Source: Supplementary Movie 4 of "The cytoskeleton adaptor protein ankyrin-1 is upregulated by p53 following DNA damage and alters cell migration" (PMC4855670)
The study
The authors use cultured human cells, mainly the non-tumorigenic breast epithelial line MCF10A, to ask what ankyrin-1 (gene ANK1) does in cells with DNA damage. They deplete it with siRNA and damage DNA with the topoisomerase II inhibitor etoposide.

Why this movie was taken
It is one of four movies of wound-healing (scratch) assays, comparing control or ANK1 siRNA, with or without etoposide. The caption does not name the condition; from the file order this is probably ANK1 siRNA plus etoposide (25 µM for 24 h before the scratch; the undamaged controls got DMSO), but this is unsure. A confluent layer was scratched with a 10 µl pipette tip. Single panel, phase contrast, ×5 magnification, no fluorescent marker. The cell-free band across the frame is the scratch. Images every 10 min for 48 h; no clock or scale bar in the frames.

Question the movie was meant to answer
How do the cells at and behind the scratch edges move and change shape over time, and how does the width of the gap change, if at all?

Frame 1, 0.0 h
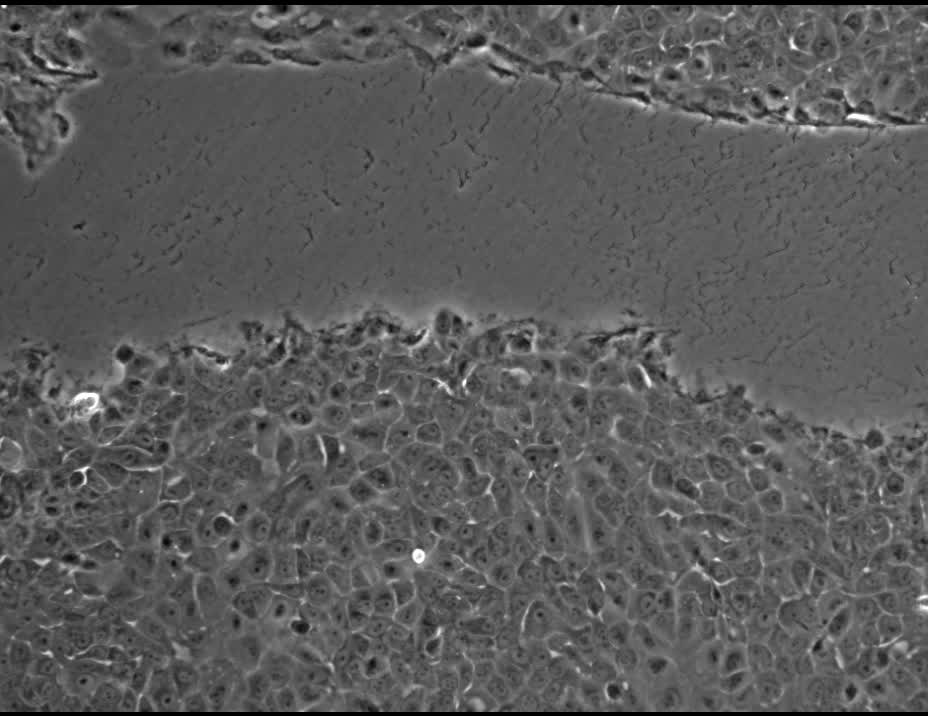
An epithelial sheet, probably MCF10A, has just been torn open, and its cells have not yet begun to respond. In such sheets, cadherin junctions couple neighbours mechanically while integrins grip the substrate. Losing neighbours on one side normally leads edge cells to polarise, with Rac-driven actin polymerisation pushing out lamellipodia, and the pull passes through junctions to the rows behind. Over 48 h, division can also help fill a gap. Etoposide traps topoisomerase II on cut DNA, leaving double-strand breaks that activate p53 and usually halt the cycle, so if this is the damaged condition, closure should depend mostly on migration and spreading. The experiment asks whether cells depleted of ankyrin-1, an adaptor linking membrane proteins to the spectrin-actin cytoskeleton, still move normally.

At present the sheet behind the lower edge is confluent and cobblestoned, with nucleoli visible in many nuclei; cell size varies, and some cells are broad and flat, which would fit damage-induced arrest but does not prove it. Both margins are ragged, with dark, crumpled cells and torn fragments, and no broad lamellipodia are evident. The few rounded, phase-bright cells could be dividing, dying or detached. The bare band carries short dark marks, probably cell or matrix remnants left by the tip.

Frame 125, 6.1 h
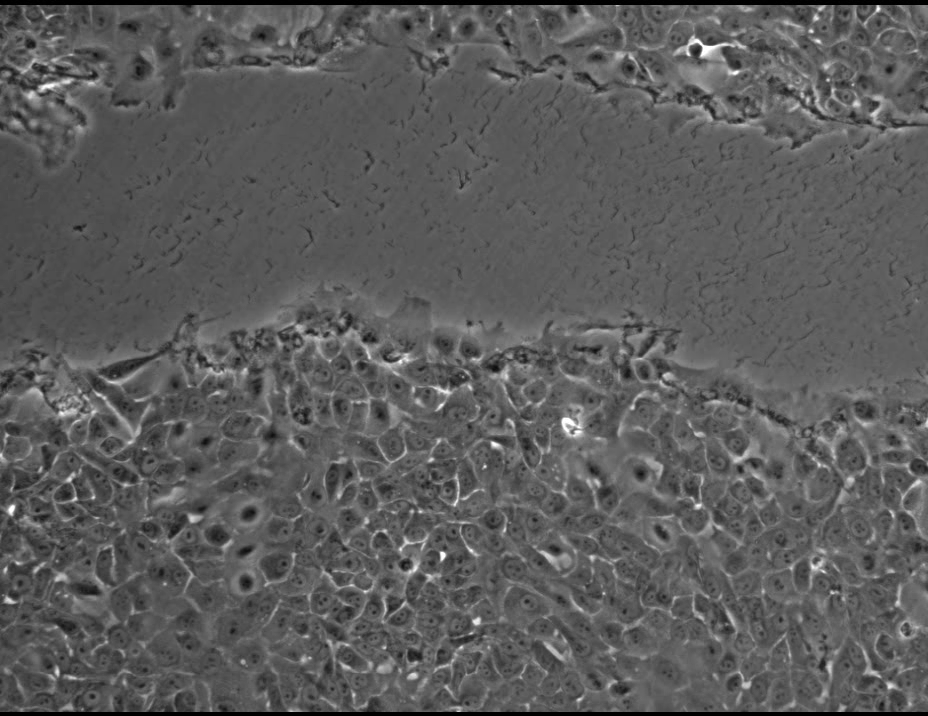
The edge cells have polarised and begun to crawl into the gap, though slowly and unevenly. Little moves in the first hour; by 2–3 h thin lamellae emerge along the lower margin, and by 6 h broad, flat ones reach past the torn rim, with smaller protrusions on the upper side. Rac-driven actin assembly is probably pushing these out. Most of the dark rim stays where it was as cells spread past it, so it is probably debris from cells killed by the tip. The band remains wide open.

Behind the edge, cells shift and change neighbours, some elongate obliquely toward the wound, and bright clefts open between them, suggesting that pull or local contraction is straining the junctions.

The rounded cell deep in the sheet collapses by 2 h into one compact, dark body without visible daughters, which favours death over division. The bright cell at the lower edge breaks down into granular remnants. In the upper sheet, a cell rounds at 3.5 h and is still one dark ball at 6.1 h, too long for an ordinary mitosis, so it is probably stalled in mitosis or dying. No clear division is seen, so movement and spreading appear to drive this early advance.

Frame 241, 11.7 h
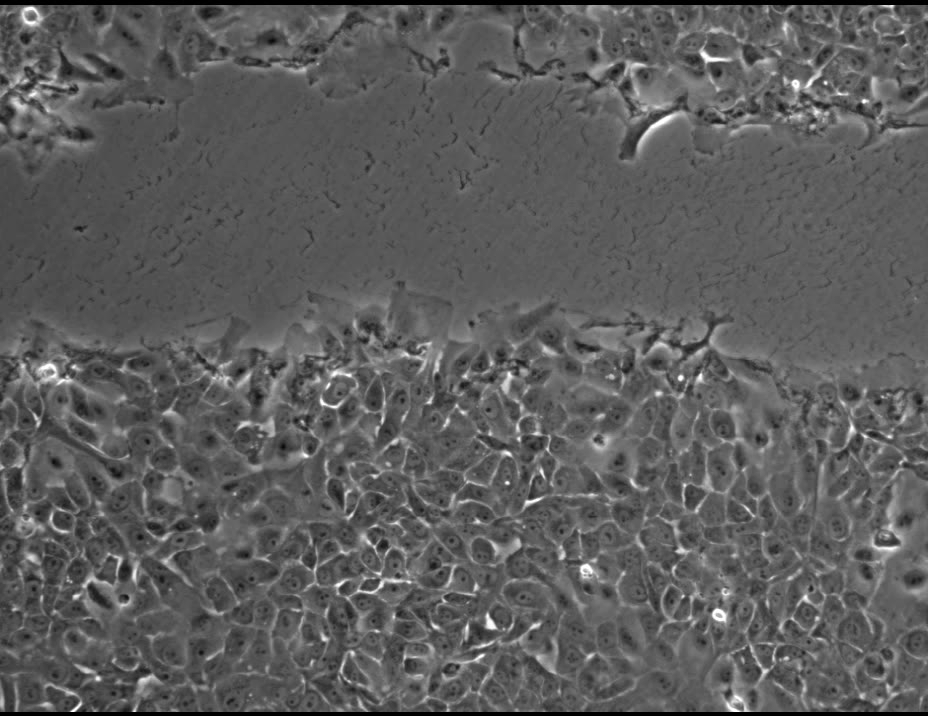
The edge cells are still protruding, but little of that effort becomes net advance: lamellae reach only slightly farther into the gap, and most cell bodies stay near the torn rim. The central lower lamella narrows by 8 h and then fans out again, while at one end of the lower margin a thin process broadens into a flat lamella by 11.7 h. Such reshaping suggests that actin assembly works but that adhesion and forward transmission of pull are limiting; slow migration is probable, but the condition is unproven.

Tension is evident where an edge cell arcs between its anchor points from about 9 h, then contracts into a dark, branched shape. A cell on the upper rim takes a similar curved form after 10.8 h.

Behind the edge, cells keep rearranging, and some stretch obliquely. The upper-sheet cell that rounded at 3.5 h buckles into several lobes at 6.5–6.8 h, yet settles back as one spotted, dark body by 9 h. A stalled mitosis whose cytokinesis failed would look like this, and etoposide does produce micronucleated cells in HeLa [PMC7502055], but no DNA label shows it here. Another cell rounds at 6.2 h and blebs from 7.2 h, and several shrink into granular remnants or compact dark bodies, which favours death. No cell leaves two clear daughters.

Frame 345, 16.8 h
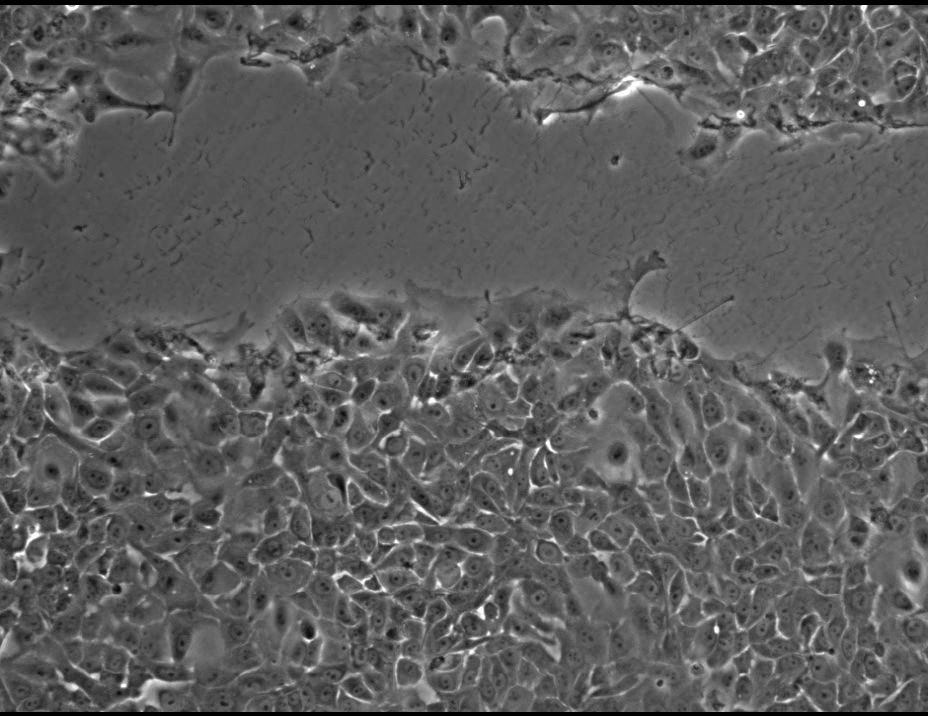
The edge cells now bring their bodies up behind their lamellae, and the front makes its largest gain so far. At the central lower edge, nucleated cells, still side by side, have moved past the torn rim by 16–16.8 h, and on the upper side another body emerges by 16 h. The open area shrinks by about 8% of its starting value in these 5 h, as much as in the 11.7 h before, mostly at the lower margin. This weakens my suggestion that forward pull is generally limiting, although the band remains wide open.

Protrusion is still poorly stabilised. The curved upper cell stretches thin by 13.4 h, then its body swings aside while the far tip stays stuck on a thread, which parts by about 16 h and leaves a small fragment in the gap. The tip's contacts probably held while contractility pulled the body away. On the lower edge, another cell pushes out a branched lamella from about 15 h.

Within the sheet, a dark cell shrinks into a star with neighbours converging on it, suggesting local contraction, possibly extrusion. A bright-rimmed cell re-flattens after 12.6 h without dividing. Another, deep in the sheet, rounds at 13.8–14.0 h, shows two dark bodies at 14.2 h and flattens: a likely division, so any arrest is not complete. One very broad cell with a large nucleus becomes conspicuous by 13.4 h, fitting damage-induced arrest without proving it.

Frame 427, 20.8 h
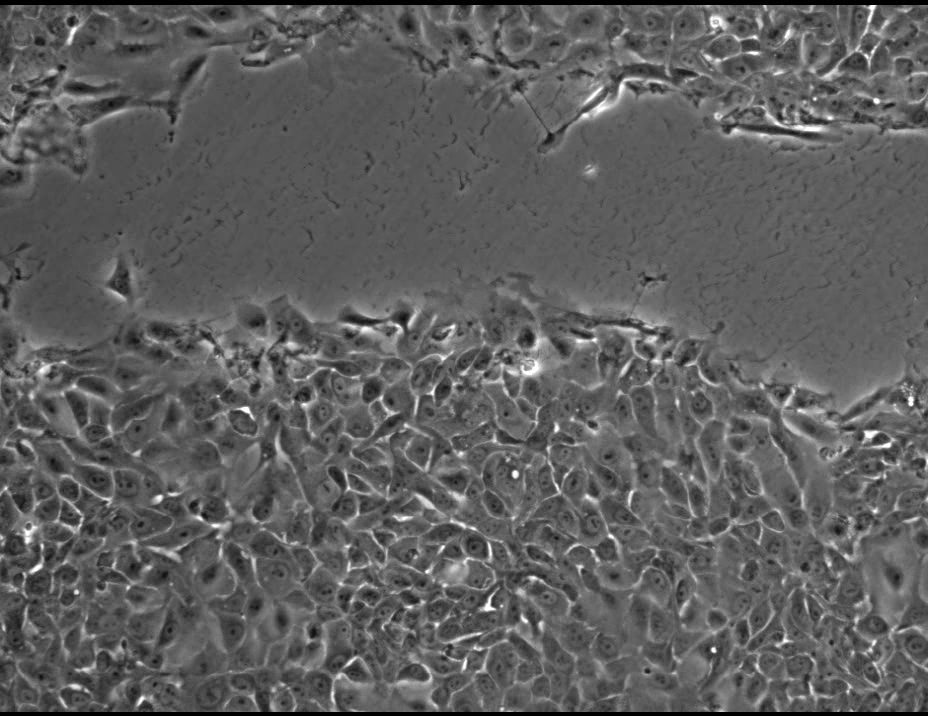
The edge now stalls: cells keep extending into the gap, but the open area is no smaller at 20.8 h than at 16.8 h. Most bodies that passed the central lower rim stay there without going farther. The branched lamella beside them withdraws by 18.8–19.5 h, leaving a remnant on a thin thread. On the upper side, the emerged cell protrudes at 18.1 h, then lies flat along the rim by 20.1 h. Contractility probably exceeds adhesion at the front, though pull from neighbours through junctions could do the same.

One cell at the central lower margin thins into a spindle along the rim, rounds at 19.5 h, forms a pair at 19.8 h and re-spreads as two cells by 20.2–20.8 h. This is a convincing division at the wound edge itself, and a deeper cell probably splits at 18.2 h. Some cells are therefore still cycling, so arrest cannot be general.

A lone cell travels along the gap from 17.5 h, spindly, then compact at 20.1 h, then re-spread, so the bare surface does support crawling. Holding a coordinated front seems the weaker step.

Behind the edge, some clefts close as cells shift. One rim cell turns bright and granular by 20.8 h, probably dying.

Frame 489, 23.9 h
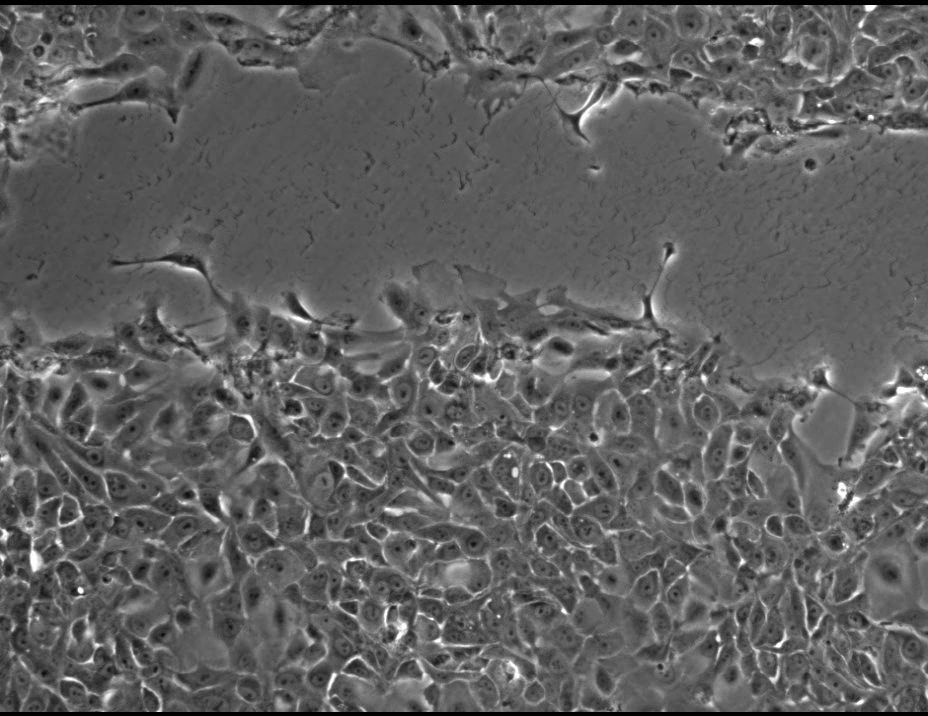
The sheet is now yielding behind its own margin: a cleft just inside the lower rim, slight at 21–21.8 h, widens steadily into a smooth-sided, apparently cell-free hole by 23.9 h, with a thin strand bridging its wound side. A second, still narrow cleft brightens behind the central lower rim from about 23.2 h. Actomyosin tension has probably parted weak junctions or detached a cell, though loss of a dying cell could also have seeded them. This supports the idea that cohesion and adhesion, rather than force production, are limiting.

Elsewhere the edge is still protruding. The central lower lamella fans out again, regaining some ground, and a neighbouring cell sends out a long, thin process from 22.8 h. The lone cell elongates, turns and rejoins the lower margin through a slender extension by 23.4-23.9 h. The stretched upper cell shortens toward its rim, so the band remains wide open.

Two divisions are clear. One cell in the sheet rounds at 22.2 h, is a pair at 22.5 h and has flattened as two neighbours by 22.8 h. Another, at the lower rim, is round at 22.8 h, forms a bright pair at 23.2 h and re-spreads as two cells by 23.8 h. The sheet is making new cells while its edge fails to hold ground.

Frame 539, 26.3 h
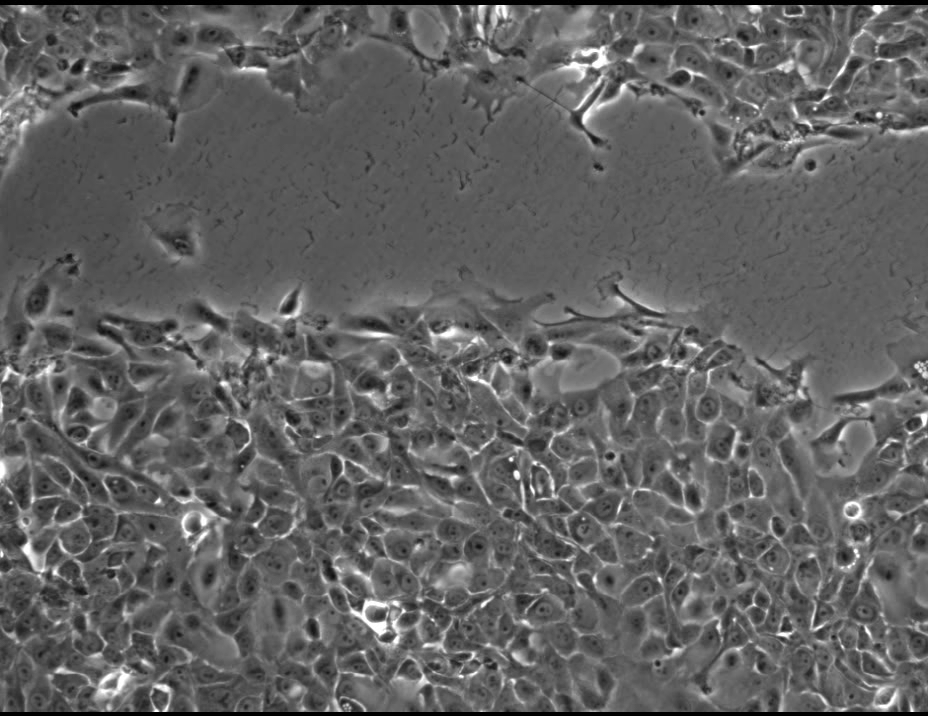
The sheet keeps tearing itself open as fast as its edge advances. The second cleft, behind the central lower rim, is lens-shaped at 24.0 h and a broad, smooth-sided hole by 25.5 h, so the first was not a one-off. Both fit contractile tension parting weak junctions, though a departing cell could seed them. The first hole loses its strand by about 24.5 h, then a dark, branched cell stretches across its wound side and the hole shrinks, so local repair is still possible.

Protrusion remains reversible. The long process on the lower edge withdraws by 25.5 h, then branches along the rim, and the central lamella flattens back. The lone cell's tether gives way after 25.1 h. It compacts, then re-spreads alone, so its rejoining was not stable. At one end of the lower margin, a nucleated cell does move into the gap, but the band stays wide open.

Division continues on both sides of the wound: a cell at the upper rim rounds at 24.3 h and pairs at 24.7 h, one in the lower sheet pairs at 25.5 h and lies as two neighbours by 26.0 h, and a deep one rounds at 25.8 h and is splitting at 26.3 h. Other rounded cells, in both sheets, re-flatten without a clear pair, so some may be failing to divide or merely contracting.

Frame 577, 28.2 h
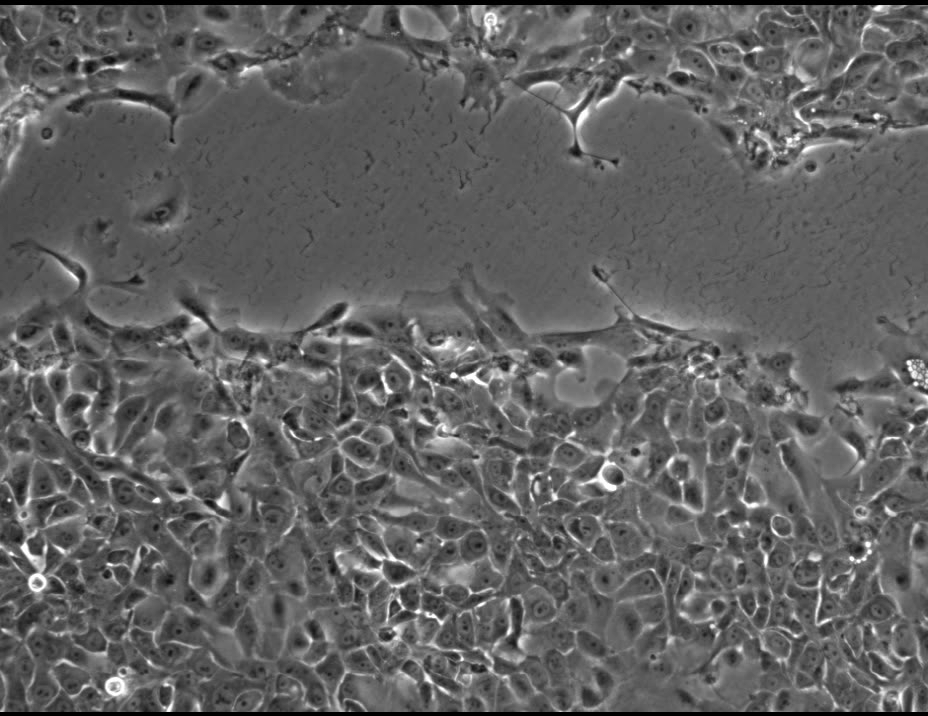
The sheet keeps dividing behind an edge that cannot hold its ground. One cell behind the central lower margin darkens and contracts at 26.5 h, is rounded by 26.8 h, forms a paired body at 27.0 h and has flattened into the layer by 27.5 h; a second, nearby, rounds and pairs at 27.8 h. That order and speed fit mitosis better than blebbing death, though this does not settle the condition. A neighbour is round at 28.2 h, its fate still open.

New cells are not closing the gap, because the front remains unstable. The central lower lamella splits into finger-like lobes, then broadens on one side. At one end of that margin, the advancing cell thins into a forked spindle, while the upper Y-shaped cell stays stretched between anchors. A broad lamella does fan out on the upper side. Contractility probably still outpaces adhesion.

Both holes persist; thin lobes probe one of them without sealing it. The lone cell reorients but barely travels.

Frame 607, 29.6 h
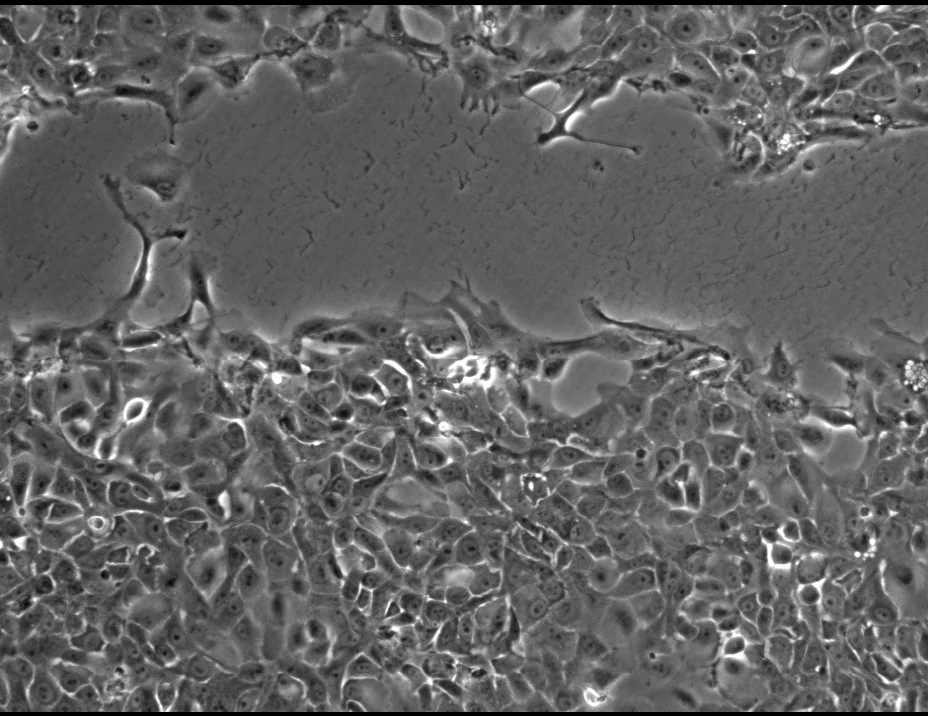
The sheet is dividing often now. A cell at one end of the lower margin rounds by 28.6-28.9 h, forms a bright pair at 29.1 h and has flattened by 29.4 h; one a few rows behind rounds at 28.9 h, pairs at 29.4 h and is largely flat by 29.6 h. The neighbour left open at 28.2 h shows two bodies at 28.5 h and flattens, so it divided too, and another cell has just rounded. This argues against widespread lasting arrest. It would fit undamaged cells, or damaged ones that recovered or escaped the checkpoint, so death alone cannot explain the rounded cells. A bubbling cluster behind the central lower rim is probably dying cells.

The extra cells still do not close the band. The forked edge cell draws in its sideways process and swings upright into a long stalk ending near the lone cell, which narrows and re-spreads. Its neighbour also turns into the gap. These are individual excursions rather than a shared front, and the holes persist behind them.

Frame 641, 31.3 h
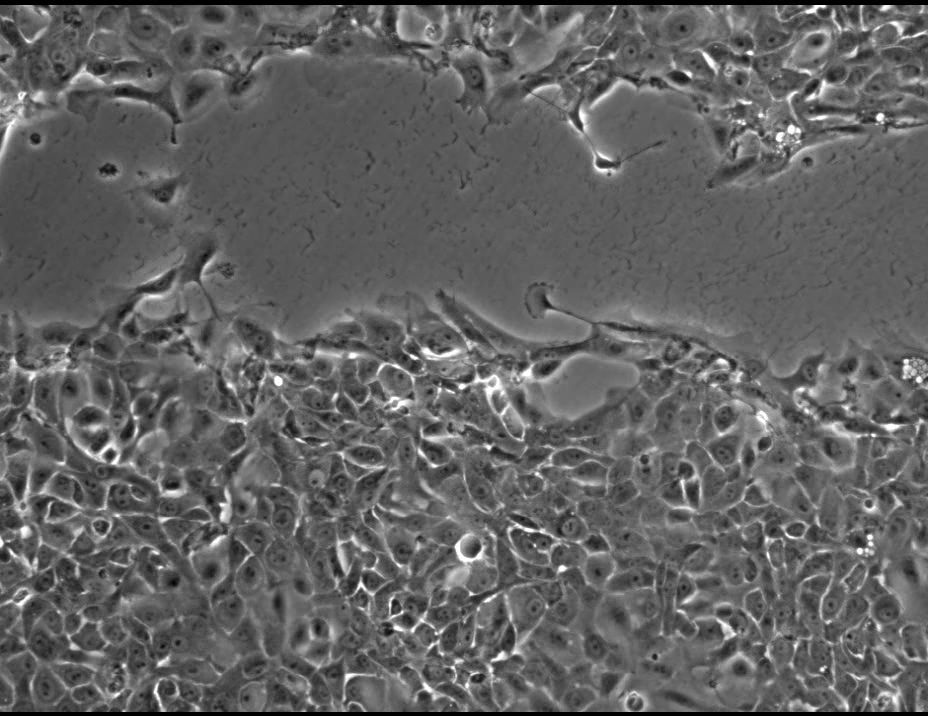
The edge is now failing at the scale of single cells: the long stalked cell near the lone cell could not keep both ends attached. Its body slides back toward the lower margin from about 30.2 h, its tip stays stuck as a thread, and by 31.0 h that tip is a severed dark remnant while the body joins its neighbour. So adhesion is not uniformly weak. Probably the far contacts held, while contractility and poor release pulled the cell apart. The broad upper lamella has also gone, although a lower-edge cell builds a small fan on a thin stalk and the upper Y-shaped cell shifts its apex into the gap.

Division continues: two cells near one end of the lower margin are rounded at 29.9 h, paired at 30.2 h and flatter by 30.5 h. Another rounds deep in the sheet by 31.0 h. The bubbling cluster fades as outlined cells appear nearby, so my reading of death there is less secure.

Cells largely cover the gaps near the other end, but the central hole and the band stay open.

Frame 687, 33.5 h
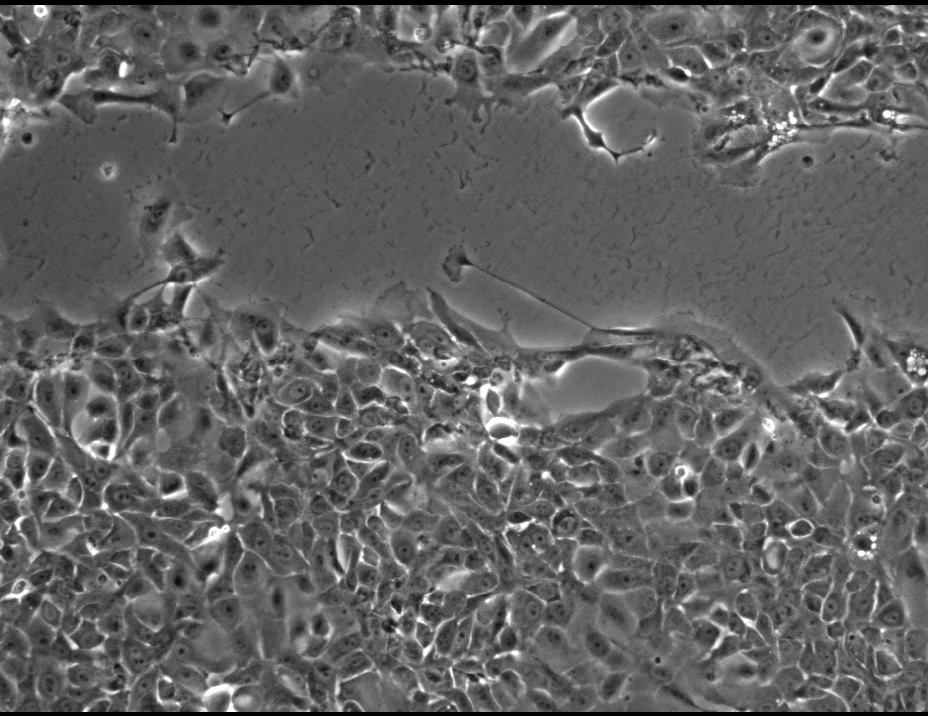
The edge cells are still sending out explorers instead of advancing as a front, and one now shows how far protrusion can outrun the sheet. The fan on the lower edge crawls steadily into the gap, shrinks at 32.3 h, then re-spreads by 32.8-33.2 h, drawing its stalk into a long, taut tether. Its leading adhesions evidently hold, but the base stays anchored at the rim, so the pull probably stretches the cell without bringing neighbours along.

The tip severed from the stalked cell stays where it was left, beside the lone cell, and shrinks to a compact body, so that break was real. A different dark piece, beside the neighbouring edge cell, sprouts finger-like lobes by 32.0 h and becomes a continuous process of that cell by 33.1 h. The lone cell stretches toward this group at 32.0 h, recoils, then ends up close to it. On the upper side, another cell peels into an arc and extends a thin process.

The deep rounded cell forms a pair by 31.5 h and flattens by 32.0 h, confirming division. Another rounds beside the central hole, fate open. Hole and band persist.

